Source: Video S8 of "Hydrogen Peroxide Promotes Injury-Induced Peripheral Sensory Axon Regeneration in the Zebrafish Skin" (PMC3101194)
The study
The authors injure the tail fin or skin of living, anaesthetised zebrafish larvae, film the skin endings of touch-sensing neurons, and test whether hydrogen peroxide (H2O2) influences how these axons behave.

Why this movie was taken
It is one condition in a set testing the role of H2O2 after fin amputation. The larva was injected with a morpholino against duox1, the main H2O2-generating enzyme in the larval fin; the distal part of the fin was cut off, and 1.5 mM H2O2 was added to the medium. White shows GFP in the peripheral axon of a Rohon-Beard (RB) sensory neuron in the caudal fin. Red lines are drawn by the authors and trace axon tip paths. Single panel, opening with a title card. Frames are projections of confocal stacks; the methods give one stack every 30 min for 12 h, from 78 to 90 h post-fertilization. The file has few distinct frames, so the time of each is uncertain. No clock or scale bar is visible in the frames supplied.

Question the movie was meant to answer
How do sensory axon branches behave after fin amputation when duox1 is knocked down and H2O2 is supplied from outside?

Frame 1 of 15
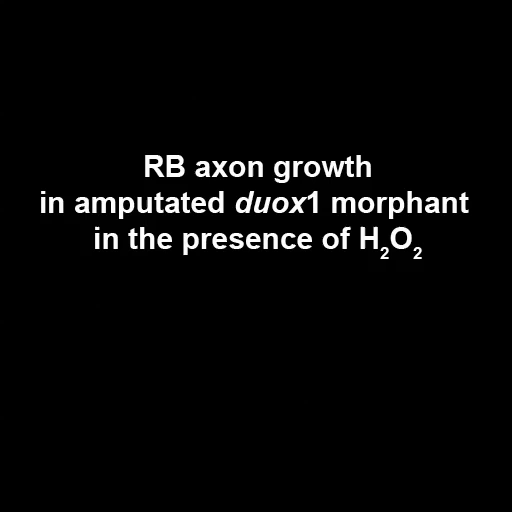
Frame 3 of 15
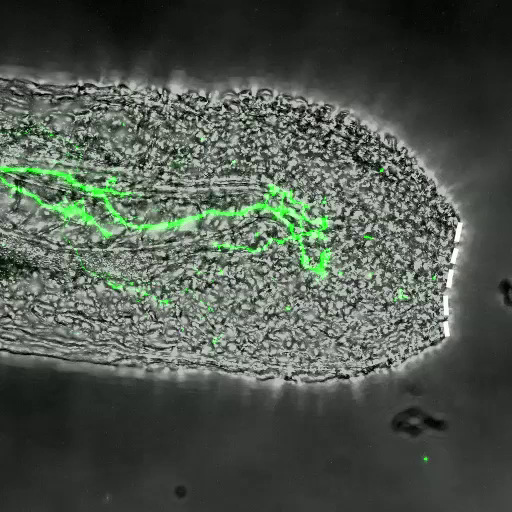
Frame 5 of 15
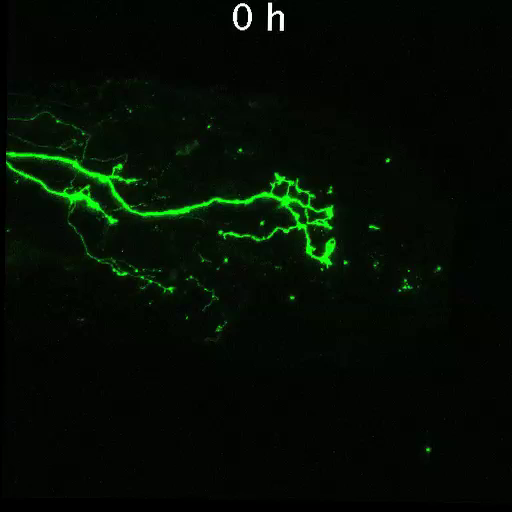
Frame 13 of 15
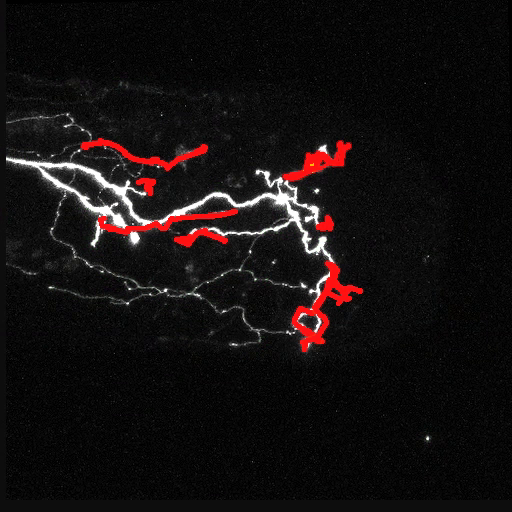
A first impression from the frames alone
Distal growth runs along the fin's dorsoventral axis and leaves the skin next to the cut uninnervated. Frames: the largest net gain is the ventral limb, which runs roughly parallel to the cut. The fine beaded processes end at about the same distance from the wound as this limb. In the traced view, spurs that went further toward the cut are not matched by persisting axon, and the earlier notes record cut-facing twigs shrinking. The labelled skin between this front and the cut stays empty at 10 h. Established: H2O2 in the medium should reach skin broadly. Inference: H2O2 may permit extension while another cue sets where it can go, such as unlabelled axons, stressed keratinocytes near the wound, or a change in skin structure. A shared front for two sets of processes would point to a skin property rather than a property of one neuron. The match could be coincidence in one fin.

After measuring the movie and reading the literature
Regrowing skin nerve leaves its lost territory empty
In one fish fin given hydrogen peroxide, a cut touch-nerve regrew over 10 hours yet left most of the skin it had just lost empty; one of its two growing end branches turned aside, which may be a known avoidance habit or simply slow regrowth.

Touch-sensing axons in larval zebrafish skin face a known obstacle: cut at 78 h, they regrow but avoid the skin they lost. The first reader saw an empty band beside the amputation plane in a duox1 morphant given H2O2 and proposed that skin near the wound blocks axons. The band is real; that cause is not supported. No test of cause could be run here: one fin, sparse label, no perturbation of repulsion, no chance model.

What is seen. No labelled arbor occupies the far denervated zone at 8 of 8 time points. Drift-corrected gaps to the cut go from 145/118/119 px (dorsal/mid/ventral) to 117/115/107 px, roughly 85-94 um (scale read from Fig 6C). The fin edge is stable. Of two distal limbs with lasting gain, the ventral one runs 78 px ventrally and 22 px away from the cut; the dorsal one advances 51 px toward the cut and stays. One ventral spur extends at 6-7 h and withdraws. New growth overall is more axial than dorsoventral. The shared front is a last-frame impression, since the fine beaded tip is still moving.

What was missed. At 0 h the empty zone contains GFP fragments that mostly clear by 6 h: it is freshly lost territory, shaded as such in Fig 6C. Arbor inside the hull of the eight fragments is zero throughout. Skirting and transient entry match the avoidance described in PMC2805760 and, for RB axons, in the source paper. I put incomplete relief of avoidance at about 45% and slow regrowth across a deep zone at about 30%.

What speaks against avoidance. The dorsal limb's advance; small net entry into my copy of the Fig 6C zone (1 to 13 px, or 38 to 122 px, depending on placement); a fine ventral axon that regrows through or beside its own debris (by eye); the authors' report that H2O2 relieves avoidance.

Other fins. In S3 (wild type) axons cross debris-filled skin and the minimum gap falls from 46 to 28 px, though ventral bands do not close. In Fig S5D axons lie near the margin under H2O2, with p53 also knocked down. None of five opened movies clearly repeats the pattern.

What is left is modest: the example fin for rescue shows activity with little lasting entry into its shaded zone, while the paper's rescue number counts growth plus retraction. Re-entry would need measuring in more animals.

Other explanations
1. Slow or too brief regrowth across a deep lost zone (about 30%). For: dorsal tip still gaining; zone about 95 um deep at 0 h against published mean linear growth of about 30-47 um in 12 h after amputation. Against: the ventral limb grew about 80 px (roughly 63 um) but sideways.
2. Skin near the wound bars axons despite H2O2, the first reader's idea (about 7%). For: empty band at the cut. Against: in Fig S5D (duox1/p53 morphant, amputated, 1.5 mM H2O2) axons and tip tracks lie close to the cut, though its shaded patch itself looks largely empty at 12 h and p53 is also knocked down; S3 tips come within 28 px.
3. Tiling with unlabelled axons (about 8%). For: sparse label. Against: amputation degenerates branches near the wound (Fig 1B); isolated trigeminal arbors still avoid. Not testable here.
4. Artefact (about 3%): drift corrected and fin edge stable; axons too dim to detect not excluded.
5. Something else (about 7%).
Separate sub-claim, shared front: chance or contact at one time point (about 80%); a check. Whether fine and bright processes belong to one neuron is unknown.

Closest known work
Nearest, PMC2805760 (opened): trigeminal axons severed at 78 hpf regrow but avoid former territory (0.3% reinnervated; 12 of 18 never re-enter, 6 of 18 only transiently), also in isolated arbors. Same: age, behaviours, lost territory. Differs: head, laser cut, no wound, no H2O2.
PMC3101194 (source, opened): same avoidance for fin RB axons after axotomy alone, relieved by amputation; presents S8 as rescue.
PMC11361710 (opened): burn, not transection, impairs fin sensory axon regeneration, with ROS spread through tissue. Differs: burn, no duox1 knockdown, no bath H2O2.
PMC12606303 (abstract only): redox species in axon degeneration.
Left as new: only that the example fin for H2O2 rescue keeps most of its lost zone empty, n=1.

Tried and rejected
- Whole-frame and proximal registration: inconsistent (proximal match score fell to 0.5), so the distal arbor was used; its own score falls to 0.68-0.72.
- Fig 6C polygon: copied by eye, answer depends on placement. Area within 12 px of arbor, 0 h to 10 h: 0.3 to 2.1%, 3.1 to 8.4%, 6.7 to 16.6% for shifts 0, -10, -20 px; peak at 7 h each time. So there is a small net entry.
- Debris-hull area within 12 px of arbor falls from 6.4 to 1.9%; threshold and hull are coarse.
- First S3 front measure: threshold dropped the fine regrowing loop; a lower one recovers it, which shows the method can detect entry.
- Rising gaps in S7 (8 to 39 px): probably image drift against a fixed cut line; not corrected, so not used.
- Red tracings not used as evidence of persisting axon.

